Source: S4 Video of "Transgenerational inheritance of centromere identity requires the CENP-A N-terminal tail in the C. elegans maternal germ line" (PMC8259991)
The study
CENP-A is the histone H3 variant that marks centromeres. C. elegans chromosomes are holocentric, with CENP-A along their whole length. The authors deleted the first 99 amino acids of the CENP-A N-terminal tail ("Δ-tail") and examined centromeres in the germ line and embryos over successive generations.

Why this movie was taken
It shows the first embryonic division of an F2 embryo, whose mother was homozygous for Δ-tail. A companion movie (S3) shows an F1 embryo from a heterozygous full-length/Δ-tail mother. Histone H2B marks chromosomes and γ-tubulin marks spindle poles. The caption says both carry mCherry, although the legend of the related figure says GFP; both are in the same single grey channel. One panel, no printed clock or scale bar. The general methods give live embryos at 20°C on a spinning disk microscope, 63× objective, stacks of 10 sections 1 µm apart, every 10 s; the playback rate of this file is not stated.

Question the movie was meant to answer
How do the chromosomes and spindle poles behave during the first division of this embryo?

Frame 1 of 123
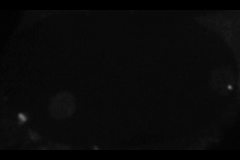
This is a one-cell *C. elegans* embryo after meiosis, its maternal and paternal genomes still in separate pronuclei at opposite ends. Normally the sperm supplies the centrioles, the centrosomes mature, and their microtubules draw the pronuclei together. Chromosomes then condense, kinetochores assemble on CENP-A along their whole length, and spindle microtubules align the sister chromatids and pull them apart. In the hermaphrodite germ line, CENP-A and its loading factor KNL-2 leave chromatin at meiotic entry and return in diplotene [PMC8714079], so the maternal germ line has to rebuild its centromeres. This division therefore tests whether usable centromeres reach or form in the embryo when the mother made only Δ-tail protein.

The embryo is still well before mitosis. H2B fills one round pronucleus faintly and evenly, so its chromatin is decondensed. The compact, bright body just outside it is most likely a polar body, which would make this the maternal pronucleus and this end anterior. At the opposite end, a γ-tubulin focus sits at the edge of a much fainter nuclear haze, probably the sperm pronucleus with its centrosome, marking the posterior. Only one focus is resolved; the pair may be unseparated, or one may lie out of focus. The cytoplasm between is empty of chromatin and poles, so migration has barely begun, and nothing yet reveals a centromere defect.

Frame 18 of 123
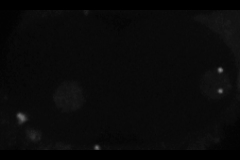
The sperm-derived centrosome pair has split, and its two halves have spread to flank the paternal pronucleus, the first step in building a bipolar spindle. This resolves the single focus noted earlier as most likely an unseparated pair. Two γ-tubulin foci appear close together by frame 4, move apart quickly until about frame 7, then separate only slowly while staying at the nuclear rim. In other work on this embryo, dynein anchored on the nuclear envelope and cortical flow drive this separation. The foci are also somewhat brighter, consistent with maturing centrosomes recruiting γ-tubulin; one dims briefly near frame 15, probably because it left the focal plane.

The cell surface also indents from both sides near mid-embryo as dark, unlabelled wedges. This is most likely the pseudocleavage furrow, which in this zygote accompanies polarizing cortical flow and does not depend on the spindle [PMC5117871]; the cortex itself is unlabelled here.

Both pronuclei have enlarged slightly, probably through nuclear import, and crept inward, but they remain far apart. Their H2B is still diffuse, so chromosomes have not visibly condensed. Centrosome separation does not need kinetochores, so its success says little about Δ-tail CENP-A.

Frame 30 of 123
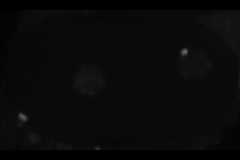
The two pronuclei are now migrating toward each other, having closed nearly 30% of the gap at a steady, similar pace while also shifting toward the same side of the embryo. The polar body stayed put, so this is not embryo drift. In other work, dynein walks the maternal pronucleus along microtubules from the sperm centrosomes, while aster forces move the paternal one. The late, fast run of the maternal pronucleus has not started. The probable pseudocleavage furrow still indents both sides and has shifted slightly anteriorly, so cortical polarization is still in progress as migration starts.

The centrosomes have swung around the paternal pronucleus. By frame 20 the two γ-tubulin foci lie close together over it, the second much fainter, and from frame 22 only one is resolved, ending on the side facing the maternal pronucleus. Most likely the pair tilted along the viewing axis, hiding the second; loss is unlikely but not excluded. The visible focus is larger, consistent with maturation or partial overlap.

The paternal pronucleus has grown. Maternal H2B is slightly mottled at frame 30, perhaps the earliest condensation, but no chromosomes are distinct, so centromere function remains untested.

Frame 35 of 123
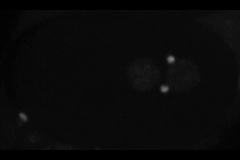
The maternal pronucleus has begun its fast run toward the sperm asters, and the two pronuclei are about to meet in the posterior half. It covers most of the closing distance, several times more than the paternal pronucleus, which creeps inward, and only a narrow dark gap remains between them by frame 35. This asymmetry fits dynein on the maternal nuclear envelope walking along microtubules toward the centrosomes, known from other work but not visible here.

The second γ-tubulin focus reappears faintly at frame 33 and matches its partner by frame 35, so the missing centrosome was out of focus rather than lost. Both centrosomes now flank the paternal pronucleus's leading face, beside the cleft where the pronuclei will meet. Their axis lies across the embryo, so it would normally have to rotate onto the long axis.

Maternal H2B is only slightly mottled and paternal H2B looks smoother. In the companion F1 embryo both pronuclei already carry coarse strands before they meet, so condensation may be late here; one embryo of each kind cannot settle it. Migration itself looks normal and does not test Δ-tail kinetochores.

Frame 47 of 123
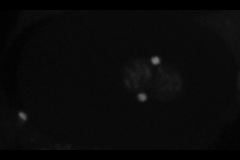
The two pronuclei meet by about frame 37-39, and the joined complex then begins centering and rotating. The maternal pronucleus finishes its posterior run and the dark gap narrows to a thin seam flanked by one centrosome on each side. After a pause until about frame 41, both pronuclei and both centrosomes move anteriorly together, while the polar body barely shifts. The centrosome axis, nearly transverse at frame 37, has tilted about 20°, and the pronuclei turn the same way, so the complex moves as a unit. In other work, dynein pulling on astral microtubules drives this, ultimately aligning the spindle with the long axis. The γ-tubulin foci are farther apart and slightly larger, consistent with continued maturation.

Chromosomes are now condensing: H2B has become coarse and streaky by frames 45-47, more clearly in the maternal pronucleus. Prophase has therefore begun, though individual chromosomes are unresolved. The F1 companion embryo reached this texture before its pronuclei met, so condensation here lags by a minute or more relative to pronuclear meeting. Depleting CENP-A or KNL-2 is known to impair condensation [PMC8714079], which this delay would fit. Centering does not require kinetochores, so attachment remains untested.

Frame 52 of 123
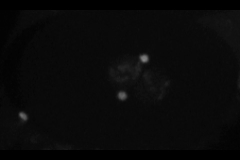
The joined pronuclei continue centering and rotating while their chromatin condenses further. The complex moves anteriorly at a fairly steady pace, and its centrosome midpoint is now close to mid-embryo, while the polar body hardly moves. Rotation is less smooth: the centrosome axis rocks back toward transverse at frame 49, then swings forward to about 30° by frame 52. Such rocking would fit competing pulls on the two asters, probably by dynein on their microtubules. The centrosomes have moved roughly 10% farther apart, but still sit beside the seam between the pronuclei.

H2B has gathered into thicker, patchy strands with darker gaps, and the paternal pronucleus now shares this texture, with strands along its posterior edge. This is advancing prophase, although discrete chromosomes remain unresolved. The two chromatin masses stay separate, with no alignment between the poles, and nuclear envelope breakdown cannot be judged. By frame 52 the chromatin is about as coarse as in the F1 embryo at the same stage, so condensation that began late has largely caught up. Δ-tail chromatin can therefore compact, while kinetochore attachment is still untested.

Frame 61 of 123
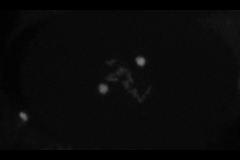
The embryo is passing from prophase into prometaphase. Chromatin compacts into ragged strands, and the two genomes lose their separate round outlines to form one broken, zigzag array between the poles by frame 61. The paternal pronucleus's haze is largely gone by frame 55, leaving discrete clumps, while the maternal mass stays rounded until about frame 58 and then collapses. Nuclear envelope breakdown is the likely cause, releasing unbound H2B and admitting microtubules, though neither envelope nor microtubules are labelled. The paternal lead could reflect asynchrony or focal depth.

The γ-tubulin poles complete centering and rotate to about 55° from transverse, so the spindle is turning onto the long axis. Part of the array already lies roughly across the pole axis, but one piece is detached and other strands point toward the poles, so no compact plate exists. Pole spacing grew only about 6%; kinetochore failure is known to let poles separate prematurely, which is not seen so far. Δ-tail attachment is only now being tested.

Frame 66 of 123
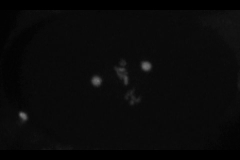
The spindle is now almost on the embryo's long axis, but it has not gathered all its chromosomes into a plate. The γ-tubulin poles rotate from about 55° to 74° from transverse. Their spacing grows about 12%, mostly between frames 62 and 64, and then holds. The spacing is close to that of the F1 embryo at this stage, only some 40 s after the maternal envelope broke down, so it is too early to tell whether kinetochores are restraining the poles.

The chromatin zigzag first straightens into a long, uneven band across the spindle by frame 64, suggesting that microtubules do move some chromosomes. By frame 66 that band has parted into two clusters. The brighter one lies between the poles, with strands at mixed angles, while the fainter one sits well to the side of the pole axis. Following the strands from their pronuclei, these are probably the maternal and paternal genomes respectively.

The F1 embryo also shows two loose groups, one off the pole axis, shortly after envelope breakdown, before they merge into a plate. This arrangement alone is therefore ordinary prometaphase and does not yet reveal a Δ-tail attachment defect.

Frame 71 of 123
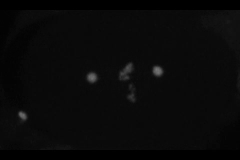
The poles are now moving apart while the chromosomes still have not split, a sign that kinetochores are holding the spindle poorly. The γ-tubulin foci separate by about 27% in a fairly continuous movement, ending the earlier pause. The posterior pole travels farther, consistent with the stronger posterior cortical pulling known in this embryo. The pole axis settles within about 6° of the long axis.

Neither chromatin cluster separates into sister sets. The brighter one tightens into a bar across the spindle by frame 69, then tilts by frame 71, its inner end leaning toward the anterior pole. The fainter one draws somewhat closer to the pole axis but stays separate. Spindle microtubules therefore probably still push or pull chromatin, without forming one stable plate.

The separation starts roughly 40 s after the maternal envelope breaks down, whereas the F1 embryo holds its poles close together through metaphase and parts its sisters only about 3 min after breakdown. This is too early for anaphase onset to be a likely cause. Without load-bearing kinetochore attachments, unopposed cortical pulling is known to part the poles at about this time, before separase is active [PMC6303103]. Failed Δ-tail kinetochores are therefore the likelier explanation, although part of the gain could come from a spindle tilting into view.

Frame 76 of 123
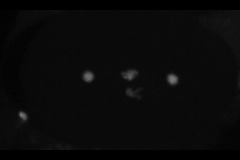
The spindle is elongating as far as an anaphase spindle would, but prematurely, and the chromosomes are not being parted with it. The γ-tubulin poles move another 28% or so apart, and the posterior pole makes most of the journey, continuing the asymmetric cortical pulling. It also swings sideways, back slightly, then sideways again. Pole spacing already exceeds that of the F1 embryo at the moment its sisters part, yet envelope breakdown was less than 2 min ago. Elongation is therefore better read as astral pulling on poles that the chromosomes do not restrain than as a sign that anaphase has begun.

The brighter chromatin cluster turns from across the spindle to lie along it by frame 74, then shortens into an irregular clump with points toward both poles. The fainter one draws nearer the pole axis and splays strands toward the posterior pole, yet stays separate. Both remain near mid-spindle, with no paired sister sets. Weak or missing Δ-tail kinetochore attachments could produce this: microtubules reorient and tug chromatin without pulling sisters apart. Unresolved separation outside the visible plane remains possible.

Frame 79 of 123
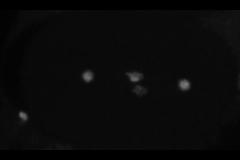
The spindle keeps elongating ahead of any segregation, and the chromatin stays behind at its middle as two unsegregated masses. The γ-tubulin poles move about 15% farther apart, more than half of it between frames 78 and 79, when the posterior pole advances sharply and swings sideways again. The anterior pole shifts outward and then back, so the net elongation is almost entirely posterior, as stronger posterior cortical pulling would produce.

During that step both chromatin clusters also shift posteriorly, by about as much as the midpoint between the poles. They are therefore probably still held or carried by the spindle, with no net pull toward either pole. The gap from the brighter cluster to either pole keeps widening, whereas chromosomes in the F1 embryo keep a nearly constant distance from their poles as its spindle lengthens. The poles are thus moving without dragging chromatin with them, as expected if kinetochore links are weak or missing.

The fainter cluster draws in its posterior strands, rounds up and comes closer to the brighter one, which keeps a tip pointing to the anterior pole. Lost attachments or a change of focal plane could both explain the vanished strands. Δ-tail chromatin thus interacts with the spindle, but the visible sisters are not being separated.

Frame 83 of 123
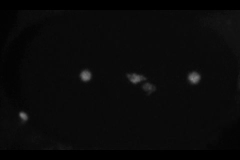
The two chromatin masses are starting to drift apart along the elongating spindle, but as whole clusters rather than as paired sister sets. The γ-tubulin poles separate by about another 12%. Most of this comes between frames 82 and 83, when the posterior pole advances and swings back near the long axis, continuing its rocking.

In that same step the fainter cluster jumps posteriorly, keeping its distance from the posterior pole and outpacing the spindle midpoint. The brighter cluster barely moves, but changes from one clear anterior tip to points facing both poles, then stretches along the axis. Microtubules from both poles are therefore probably pulling on it without parting its sisters, while the fainter cluster may now be held mainly by the posterior pole.

If these clusters are indeed the two parental genomes, this would be missegregation of whole genomes, as expected from weak or misdirected Δ-tail kinetochores. Drag from the swinging spindle could also explain the jump, and chromatin outside the focal plane is not excluded.

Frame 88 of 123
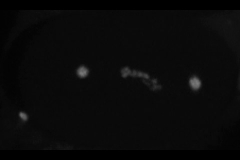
The chromatin is now being drawn out along the spindle into a bridge rather than separating into two sets. The γ-tubulin poles move only about 4-5% farther apart and reach full spacing by about frame 86, so elongation is ending, while the posterior pole keeps rocking sideways. The stretching begins about 2.5 min after envelope breakdown, close to when the F1 embryo parts its sisters. It may therefore mark the true anaphase, with cohesion released only after the poles have already run apart.

The combined chromatin lengthens by nearly half, much more than the spindle, and its two ends move slightly closer to their nearest poles. Some poleward force therefore probably acts on it, though flow along the spindle could also stretch it. The brighter cluster gathers a knob at its anterior end by frame 86 and trails a thinner strand posteriorly. The fainter one loosens into patchy strands that reach posteriorly while its inner end stays beside the brighter cluster.

So my earlier picture of clusters drifting apart whole needs revising: each is itself being stretched. A few merotelic attachments pulled by both poles, or unresolved sister links, could do this; physical continuity between the clusters is not certain.

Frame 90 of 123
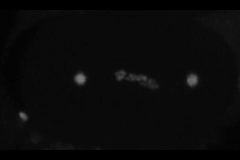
The spindle has stopped elongating, while its chromatin keeps being drawn out, mainly toward the anterior pole. Between frames 88 and 90 the pole spacing stays within about 1%. Both γ-tubulin poles shift slightly anteriorly, and they swing sideways in opposite directions, bringing the spindle almost exactly onto the long axis. The chromatin turns with them, so it is probably still held by spindle microtubules.

The anterior knob moves about twice as far as the poles, gaining slightly on its own pole, while the posterior end keeps its distance from the posterior one. A dim neck now sets the knob apart from the strand behind it. Uneven pulling on chromatin with few or poorly oriented attachments could draw this piece out, although a thin link or a change of focus could account for the neck. The fainter cluster tucks in against the strand, so most chromatin remains near mid-spindle with no matched sister sets. No cleavage furrow is visible. Frame 89 repeats 88, so this is a single step of probably 10 s, and the gain on the anterior pole should not be taken as a trend.

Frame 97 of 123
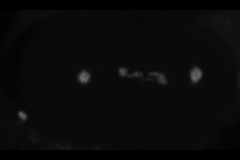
The spindle is still near full length, but its chromatin keeps being stretched, and a gap is now opening through the bridge. The γ-tubulin poles rock in opposite directions across the axis, ending with nearly unchanged spacing and a small posterior shift. The chromatin lengthens by about 10%, and its posterior end does this by gaining on its pole while the anterior knob only keeps its distance from its own.

From about frame 93 the mid-bridge thins, and by frame 95-97 a dark gap separates the knob and its short strand from a brighter posterior mass, with only a faint thread beside it. The gap appears to cut the former bright strand rather than divide the two clusters, and the two sides now carry about equal H2B, whereas the brighter cluster held some 70% before stretching. The two ends are therefore not simply the two parental genomes. Opposing pulls on a few poorly oriented attachments, or on linked sisters, could do this; continuity outside the focal plane remains possible.

The posterior centrosome looks broader and mottled, perhaps its pericentriolar material being pulled apart late in mitosis. A first shallow dark notch appears at the cell edge near mid-embryo, probably the start of cleavage, so the cell is moving into mitotic exit.

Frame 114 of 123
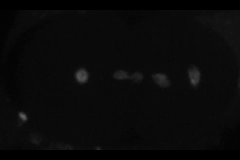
The embryo is leaving mitosis with its chromosomes still badly segregated. The γ-tubulin poles keep nearly constant spacing, and the posterior one makes its last large sideways swings around frames 103-105 before settling, so spindle pulling is probably waning. Dark notches cut in from both sides near mid-embryo from about frame 98, so a cleavage furrow has probably started although the chromatin has not cleared the middle. By frames 111-114, H2B is dimmer, smoother and more spread out, while the polar body stays bright. This points to chromatin decondensing, as in telophase, more than to bleaching.

The chromatin has resolved into a two-lobed anterior mass and a single posterior one, with about equal total H2B. A faint thread links them until about frame 108 and is then no longer seen, though decondensation or focus could hide it. The posterior mass lies about as close to its pole, as a share of spindle length, as a segregated set does in the F1 embryo, but the anterior mass lags well behind. Equal signal does not show that sisters parted correctly, because the split cut through the stretched chromatin, and the lobes might form separate nuclei.

The posterior centrosome flattens across the spindle axis and becomes ragged while the anterior one stays rounder. This is the normal pattern of pericentriolar disassembly, driven partly by cortical pulling that is stronger at the posterior [PMC5829501], so that programme is running on without proper segregation.

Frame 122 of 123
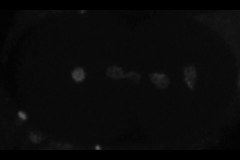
The embryo continues its mitotic exit, and its abnormally split chromatin is probably being packaged into misshapen nuclei. H2B grows dimmer and more diffuse as the masses swell. The leading anterior lobe rounds up with a paler centre, as a re-forming nucleus would, but a thin neck still joins it to the second lobe. The posterior mass enlarges without splitting. Nuclear re-formation is inferred, because no envelope is labelled.

Pole spacing is unchanged within about 1%, while the leading lobe and posterior mass edge slightly closer to their own poles. The second lobe stays near mid-spindle, so this does not rescue segregation. The posterior γ-tubulin body lengthens across the axis, dims and turns streaky, while the anterior stays compact, continuing asymmetric pericentriolar disassembly.

The dark notches on both sides near mid-embryo deepen, so a cleavage furrow is probably advancing, aimed close to the second lobe, which it could trap or cut; the cortex is unlabelled. The F1 companion embryo, by contrast, forms a tight plate, splits it into two matched sets and holds its poles together until then. Overall, the poles separated early while Δ-tail chromatin largely failed to follow. This fits failed kinetochores linked to the maternal Δ-tail genotype, though each class is represented here by one embryo.

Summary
In the one-cell embryo, sperm centrosomes build the spindle, and kinetochores on CENP-A along holocentric chromosomes should connect sisters to opposite poles. The 123 frames hold 72 distinct images, so times count 10 s per distinct image. The centrosomes separated by frame 7 (about 40 s) while a probable pseudocleavage furrow came and went. The pronuclei met by frames 37-39 (3.5 min), then centred and rotated while their chromatin condensed, later than in the F1 embryo. Nuclear envelopes probably broke down around frames 54-59 (5-6 min). The chromatin formed a band by frame 64, but this parted into two clusters by frame 66 (6.3 min). The poles then moved apart at once, their spacing more than doubling between frames 66 and 86 (6.3-8.3 min), with posterior-biased movement and rocking. Chromatin lagged at mid-spindle, stretched into a bridge from about frame 83 (8 min), and resolved into a two-lobed anterior mass and a posterior one. A probable cleavage furrow appeared from frames 93-98 and deepened; by frames 111-122 (about 11-12 min) chromatin was decondensing. Cortical pulling, which does not need kinetochores, thus continued while chromosome segregation failed.

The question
The poles separate, rotate onto the long axis and rock as usual, but they run apart prematurely, starting roughly 40 s after the maternal envelope breaks down. The F1 embryo holds its poles together, forms a tight plate and parts its sisters about 3 min after breakdown. Here the chromosomes condense but form no stable plate and no paired sister sets (frames 66-79). They are stretched along the spindle (frames 83-97) and end as two abnormal masses with about equal H2B, the anterior one lagging behind its pole (frames 97-122). The movie therefore answers the descriptive question clearly. For the cause, companion movies help: ROD-1 gathers brightly on F1 chromosomes but stays diffuse in the F2 embryo, and HCP-4 shows no clear chromosome signal in F2 either. Kinetochores thus probably failed to assemble rather than only attaching wrongly. These are single embryos, and this movie cannot show whether centromeres failed in the maternal germ line or later.

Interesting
The poles finish elongating before the time at which F1 sisters part. In other work, losing load-bearing attachments lets poles separate about 40 s after envelope breakdown without early separase activity [PMC6303103]. Early elongation is thus probably mechanical and is no evidence of early anaphase or a weak checkpoint. Confidence is fairly high; a separase sensor in F2 embryos would test it.

The chromatin is stretched toward both poles and a gap opens within its brighter strand (frames 83-97), near the expected time of anaphase. Sisters may stay linked, a few attachments may survive, or spindle flow may stretch chromatin. I am confident of the stretching, not its cause. Imaging KNL-1 with microtubules, cutting the spindle with a laser, and perturbing topoisomerase II or condensin would help separate these.

Two clusters persist after the pronuclei merge (frames 66-83), probably derived from the maternal and paternal pronuclei. The brighter holds about 70% of the H2B, yet the final masses are about equal, so the later split does not follow the parental boundary. Crosses with H2B or CENP-A labelled from one parent would test it.

In the companion F2 embryo KNL-2 becomes clear on chromatin only late, as it stretches along the spindle. Centromeres may therefore begin to re-form too late for this division. Confidence is low without the matched F1 comparison; following CENP-A into the second division would test it.

